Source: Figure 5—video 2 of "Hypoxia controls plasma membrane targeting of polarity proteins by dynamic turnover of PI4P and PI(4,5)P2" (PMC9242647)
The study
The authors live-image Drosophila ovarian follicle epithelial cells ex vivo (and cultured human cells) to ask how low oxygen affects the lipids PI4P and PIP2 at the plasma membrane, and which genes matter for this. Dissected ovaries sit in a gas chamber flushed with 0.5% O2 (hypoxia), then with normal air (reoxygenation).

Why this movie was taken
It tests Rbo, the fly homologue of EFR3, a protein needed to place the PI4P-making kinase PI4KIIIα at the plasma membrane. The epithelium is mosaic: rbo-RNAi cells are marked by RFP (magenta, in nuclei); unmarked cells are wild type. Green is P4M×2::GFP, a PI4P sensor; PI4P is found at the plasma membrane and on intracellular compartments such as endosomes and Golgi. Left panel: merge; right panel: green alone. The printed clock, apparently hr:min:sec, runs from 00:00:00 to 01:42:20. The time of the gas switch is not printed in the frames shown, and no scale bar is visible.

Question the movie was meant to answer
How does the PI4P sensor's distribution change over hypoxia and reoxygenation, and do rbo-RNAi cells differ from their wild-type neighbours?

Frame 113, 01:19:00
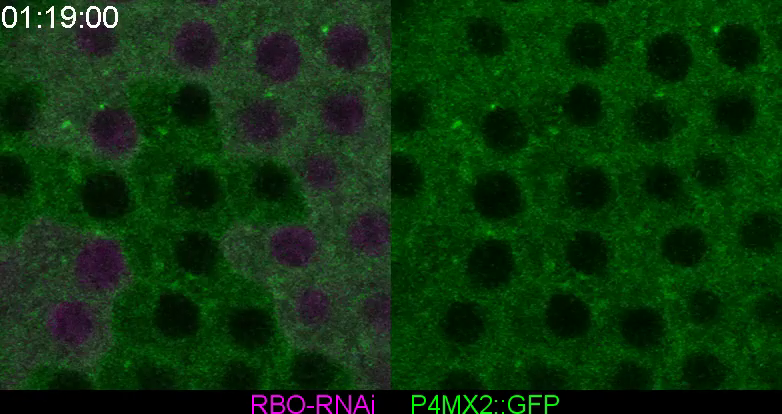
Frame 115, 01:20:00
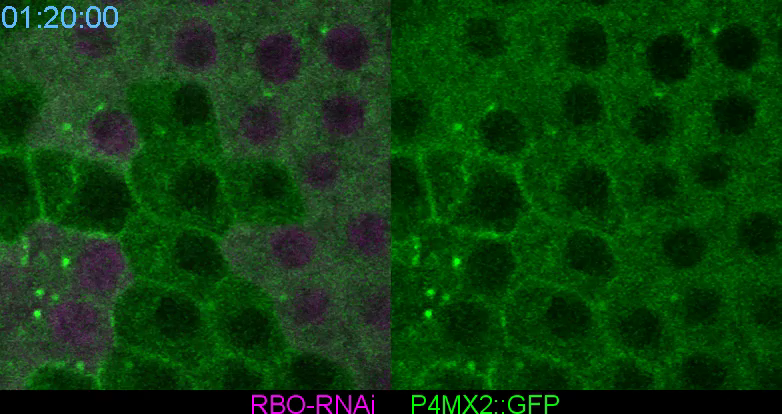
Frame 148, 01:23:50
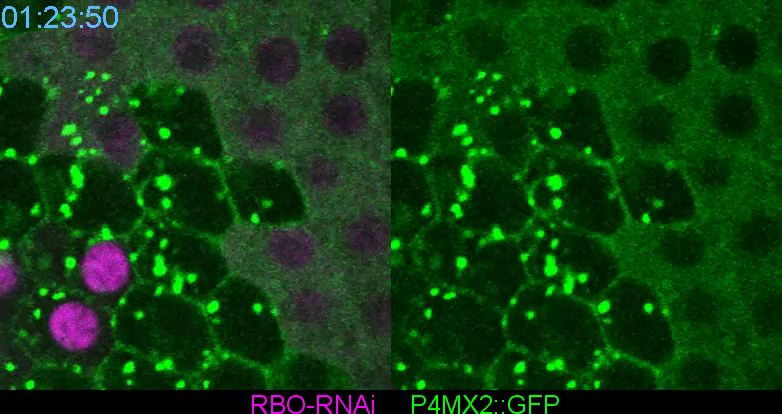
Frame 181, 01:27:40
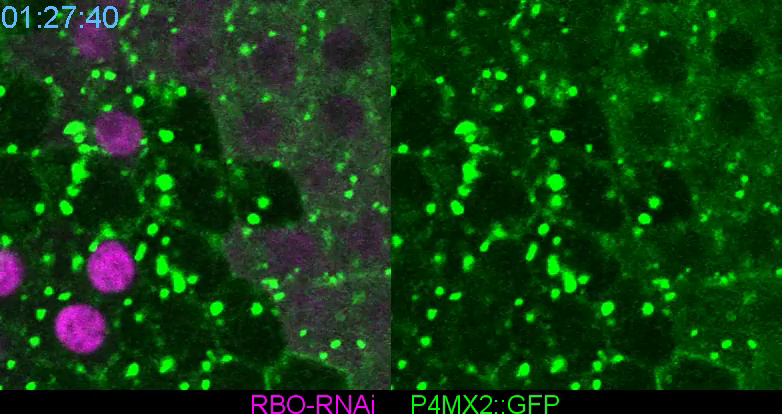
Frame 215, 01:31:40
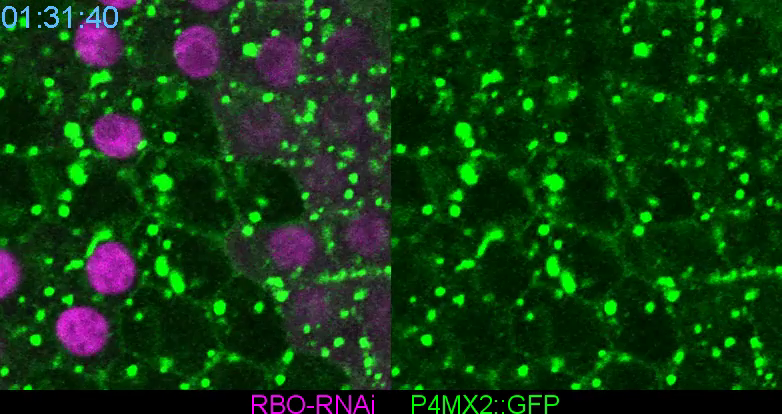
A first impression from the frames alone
Recovery front stalls at the clone edge: depleted cells stay in the depleted state for minutes beside fully recovered wild-type cells. Seen: wild-type outlines return across the field in little more than a minute, and by 01:23:50-01:24:50 these cells have puncta and clear cytoplasm. Depleted cells touching them keep P4M haze, lack new puncta and keep leaked RFP until about 01:26-01:28. The boundary follows genotype sharply, not a smooth gradient, and covers internal PI4P as well as the surface pool; nuclear import recovers later still. Inference: a smooth oxygen gradient alone should not step at a clone border, so loss of Rbo may slow energy recovery or restart of internal PI4P, a role beyond anchoring the surface kinase. Against this, the other depleted clone recovers at once, so position or prior ATP debt also matters.

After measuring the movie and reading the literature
Oxygen recovery pauses at an rbo-depleted clone edge
In one movie, when oxygen returns, a large patch of rbo-depleted fly cells keeps its lipid sensor loose in the cytoplasm about seven minutes longer than the normal cells touching it, but a small depleted patch where recovery begins restarts at once, so the gene alone does not set the delay.

Three tests that would settle the cause cannot be run here: control-RNAi clones, an ATP sensor in mosaics, and wild-type cells beyond the right clone. What follows separates what is seen from that untested cause.

Seen: when air returns, wild-type follicle cells pull the PI4P sensor to their outlines and their cytoplasm clears, at 0.6-2.1 min after 01:20 in 8 of 8 cells. In the large rbo-depleted clone to the right, 8 of 9 cells clear at 9.1-9.8 min and one at 7.6. Ten neighbour pairs across that edge differ by 7-8 min; nine wild-type pairs differ by under 1 min. A haze step lies at the clone outline at frame 157 and was small at frame 113. The observation is confirmed in this one movie.

A second rbo clone, at the lower left where recovery starts, behaves differently. Both measured cells regain puncta within 0.6 min, before the three adjacent wild-type cells, and RFP returns to their nuclei by about 2 min. Two upper-left cells are intermediate. Position and genotype together fit the times better than either alone, but the two are partly confounded.

The argument that a gradient cannot step fails: in an all-wild-type movie the front also moves cell by cell, with neighbour lags up to 5.2 min. That control does not show a boundary tracing a clone, so genotype still matters.

Inferred: energy returns as a front, wild-type cells refill the surface first, and depleted cells must wait for internal PI4P. The paper supports the surface-first order and membrane recovery at low ATP. Three measurements go against this. Right-hand wild-type cells regain puncta before the clone, by medians of about 4 min but as little as 1.2 min between extremes. The right clone clears almost together rather than as a front. An interaction term barely improves the fit. Slower energy return in depleted cells could explain the first two, but RFP import is visible only in depleted cells.

Other movies are mixed. One of two ttc7 clones is held up, yet wild-type cells on its far side are late too. By eye, PI4KIIIalpha clones lag by about 1.5 min, PI4K-3KD clones restart puncta before distant wild-type cells, and the rbo PIP2-sensor movie shows no obvious RFP delay.

The paper prints the state (Fig 5A, 86:00) and plots delayed membrane recovery, but its kymograph legend reports earlier puncta in depleted cells. The right clone of the same movie shows the reverse. That position-dependent reversal is what remains new.

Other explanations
1. Pure oxygen gradient or chance pause of the front, about 10%. For: the all-wild-type movie has neighbour lags with median 0.9 and max 5.2 min over 21 pairs, and times of 2.4-11.9 min in 16 cells. Against: here the step follows the irregular clone outline and 9 of 9 wild-type pairs lag at most 0.94 min.
2. Rbo loss slows energy return or raises post-hypoxic oxygen demand, about 20%. For: puncta and RFP are both late in the right clone; that clone clears almost together; haze appears earlier in hypoxia in 13 of 13 RNAi cells (30-40 min) than in 8 of 8 wild type (48-54 min); in the ttc7 movie RFP half-returns at 15.3-19.2 min in 3 cells of the held-up clone with a clear rise, against 8.8-10.6 in 7 left-clone cells. Against: 2 of 2 lower-left rbo cells regain puncta and RFP early; across the 13 RNAi cells earlier loss goes with earlier recovery (r=+0.79), opposite to a simple energy debt; wortmannin did not delay ATP recovery in HEK293 cells (paper).
3. Direct role of Rbo in restarting internal PI4P, about 6%. For: item (a) above. Against: the lower-left clone, and the paper's statement that puncta come earlier in depleted cells.
4. Display, focus or bleed-through artefact, about 4%. Against: nuclei stay sharp and neighbouring cells in the same frames behave normally.

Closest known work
PMC9242647 (opened; the source and nearest paper): same movie, delayed membrane PI4P and earlier puncta in depleted cells. Left as new: in one clone of that movie puncta are later than in adjacent wild-type cells, in another earlier, following position.
PMC8660022 (opened in passages): transient rise in oxygen use on reoxygenation of islets and retina; bears on a demand-driven front, but no PI4P or mosaics seen.
PMC11661448 (opened by keyword only; no match): by its abstract, how EFR3 recruits PI4KA; no recovery dynamics seen.
PMC11845315 (not opened; abstract only): fission yeast Efr3 and metformin; a lead only.
Six searches found no paper on Rbo/EFR3 loss delaying energy recovery.

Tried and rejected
A smooth gradient cannot step: rejected by the all-wild-type movie. Simple prior energy debt: not supported within the 13 RNAi cells (r=+0.79). A fixed rbo delay in puncta: against it, 2 of 2 lower-left cells. A front advancing smoothly through the right clone: not shown, 8 of 9 cells clear within 0.7 min of each other.
Failed measures: ttc7 haze half-drop (many values of 0.1 min) is not used, nor are the ttc7 neighbour lags from it; membrane contrast failed in some clone and far-right cells. Of 7 cells in the held-up ttc7 clone only 3 had a clear RFP rise (53->132, 59->157, 51->97); the other 4 rose little (35->39, 38->45, 39->46, 51->66) and their half-times, 11.7-15.2, are not used. Those four poor rises fit a hold-up but could also be weak RFP. The pixel maps were contaminated at nuclei and outlines. Bright-pixel onset failed for (195,45) (18.6 min) and was affected by wild-type outlines, so puncta were counted at three thresholds.

